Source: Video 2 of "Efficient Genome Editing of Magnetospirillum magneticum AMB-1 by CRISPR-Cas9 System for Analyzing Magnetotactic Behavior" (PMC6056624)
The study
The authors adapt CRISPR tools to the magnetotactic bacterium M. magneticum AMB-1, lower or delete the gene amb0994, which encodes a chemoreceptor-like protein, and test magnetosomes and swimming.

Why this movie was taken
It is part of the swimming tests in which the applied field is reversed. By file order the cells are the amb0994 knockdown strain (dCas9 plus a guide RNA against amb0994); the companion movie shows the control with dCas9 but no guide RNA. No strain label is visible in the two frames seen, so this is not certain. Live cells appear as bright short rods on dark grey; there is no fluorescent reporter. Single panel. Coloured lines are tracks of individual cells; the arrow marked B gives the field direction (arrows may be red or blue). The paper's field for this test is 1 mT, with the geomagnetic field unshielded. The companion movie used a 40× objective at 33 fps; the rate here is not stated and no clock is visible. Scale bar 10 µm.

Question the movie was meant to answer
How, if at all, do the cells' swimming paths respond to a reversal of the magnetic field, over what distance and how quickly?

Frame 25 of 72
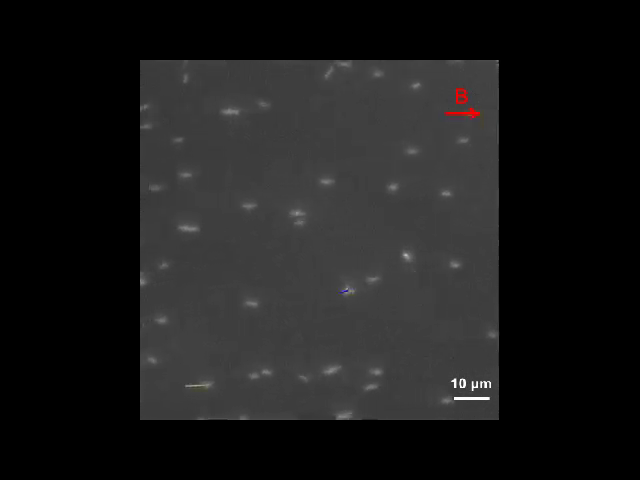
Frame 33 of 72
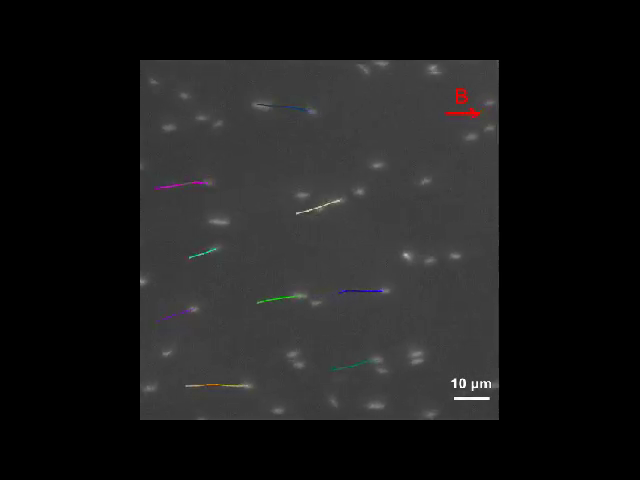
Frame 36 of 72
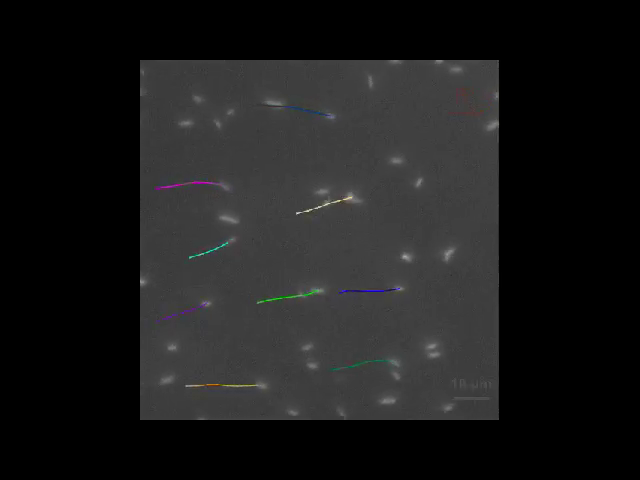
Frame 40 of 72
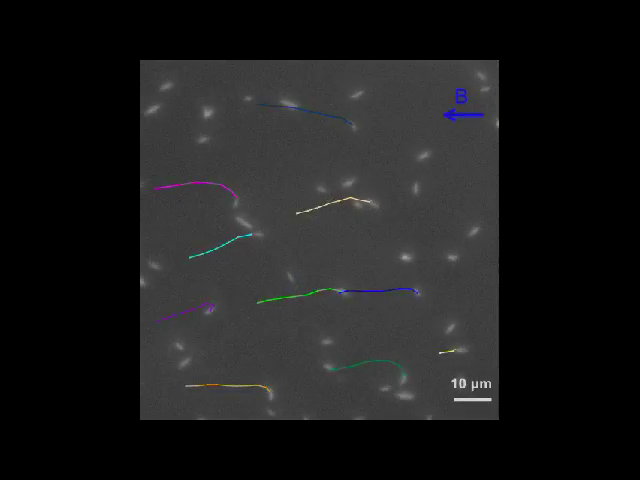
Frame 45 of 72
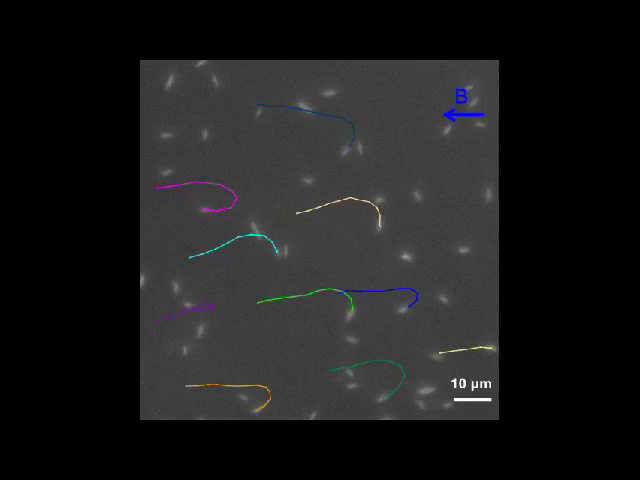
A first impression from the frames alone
About five of nine tracked cells turn the long way round, against the side their heading predicts. Just before the first tilts, about five tracked paths climb toward the upper side of the field axis, by up to roughly 20°. Simple torque in an exactly reversed in-plane field should rotate these cells on through the upper side, which is the shorter way. Instead they level out, cross the old axis and turn through the lower side, like every other tracked turn. This weakens my notes' reading that initial tilt chooses the side. Possible causes are a sideways residual or geomagnetic component that dominates while the coil field passes through zero, a reversed field not exactly antiparallel, body tilt that differs from path heading (helical wobble), or a surface-induced bias. A shared sideways field must still explain the untracked cells that rotate oppositely.

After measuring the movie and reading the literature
Drift explains part of wrong-way bacterial U-turns
Sideways transport of the swimming bacteria tilts their paths and accounts for two of the five apparent wrong-way U-turns, but three tracked cells (one marginal) and two untracked cells still turned the long way round judged by their bodies, for a reason the movie cannot show.

A magnetotactic bacterium whose field is suddenly reversed sits near an unstable balance: whichever side its moment leans, the torque should carry it on. The first reader saw about five tracked knockdown cells climb above the field axis and then turn through the lower side. I asked whether climbing paths mean leaning bodies.

Often they do not. Right-going paths rose by about 16 deg before the switch while bodies lay within about 2 deg of the field. The upward velocity left after allowing for body direction was positive in about 38 of 40 track segments, of similar size in both swimming directions and before and after reversal, while a stuck cell stayed put. That common transport is measured; that it is bulk flow is inferred.

Drift is only part of the answer. By body axis six of nine tracked cells point down at onset, so their clockwise turn is the short way; they include the climbing green and teal cells. Cyan (+18 deg), cream (+15) and, marginally, purple (+8) point up and still go clockwise. Thus two of the five climbers are explained by body axis and three are not, although after drift correction only cyan's heading is clearly upward. Two untracked cells also take the long way; the clearest, free of overlay, holds about +30 deg for eight frames, then levels off and rotates clockwise without foreshortening.

The test of the lean rule came out against it: clockwise turns were 8 of 9 with body down and 5 of 8 with body up, p=0.29, and no cut-off made it significant. Samples are small and the authors chose the tracked cells. In the control, path heading matched turn side in 8 of 8 tracked cells, but body axis in only 6 of 8, with poor fits.

The cause of the remaining turns is untested. A sideways bias while the field passes zero would fit the shared side in 13 of 17 scored turns and the unshielded geomagnetic field. Against it, other cells turn the opposite way, one pauses near upright, and Earth's static field is weak beside 1 mT. Misalignment between body and moment is a serious rival, though offsets before and after did not correlate.

In the text passages and figures opened, the source paper does not report turn side. It uses velocity angle for body angle, which drift makes unsafe in this movie. The nearest opened paper states that AMB-1 turns to a random side at each reversal. What remains new is small: five cells in one movie whose turn side did not follow their body lean.

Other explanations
Body axis not parallel to the magnetic moment, or projected helical shape (about 25% for the residue). For: cells are curved spirilla in Fig 3; cell 7 holds about +30 deg for eight frames, beyond the roughly 6 deg thermal spread at 1 mT (inference using the moment in PMC3861366). Against: offsets before and after reversal do not correlate (r=-0.19, N=7).

Surface-induced chiral torque (about 15%). For: shared clockwise sense; in the control the lateral excess flips (+0.16 right before, -0.68 left after). Against: it does not flip in this movie, and counter-clockwise turns coexist.

Out-of-plane turning seen in projection (about 10%). For: purple's very tight loop. Against: cell 7 keeps speed and aspect ratio.

Chance plus the authors' choice of tracks (about 10%). For: PMC3861366 says the side is random; untracked cells go both ways; Fisher tests not significant. Against: cell 7's steady tilt.

Active sensing or an amb0994 effect on turn side: no evidence; one movie per strain.

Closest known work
PMC3861366 (opened, passages): nearest. AMB-1 under periodic reversals, each U-turn "choosing a random direction (left or right)", swimming near glass. Same: species, assay, both turn sides. Left as new: comparing turn side with onset body axis after removing drift, in one movie, without statistical support.

PMC9365388 (opened, passages): MSR-1 in traps; wall torque and magnetic torque together shape U-turns. Different: trap side walls, no field reversal.

PMC7987682 and PMC6356978: search abstracts only, not opened.

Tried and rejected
Threshold segmentation and linking in both movies: drawn tracks contaminated the angles, so refitted with overlay masked. Preserved body offset as a sign of misalignment: no correlation, N=7. Foreshortening: none in cell 7. Turn side against body side: not significant at any cut-off. Control body-axis fits: noisy, 6 of 8 at f25. Colour extraction of paths not pursued. Left-mover 12 dropped as a likely mis-link; long cell and small cells kept. My first draft said drift explains most wrong-way turns; the counts do not support that by body axis, so it is narrowed. A check returned no output.

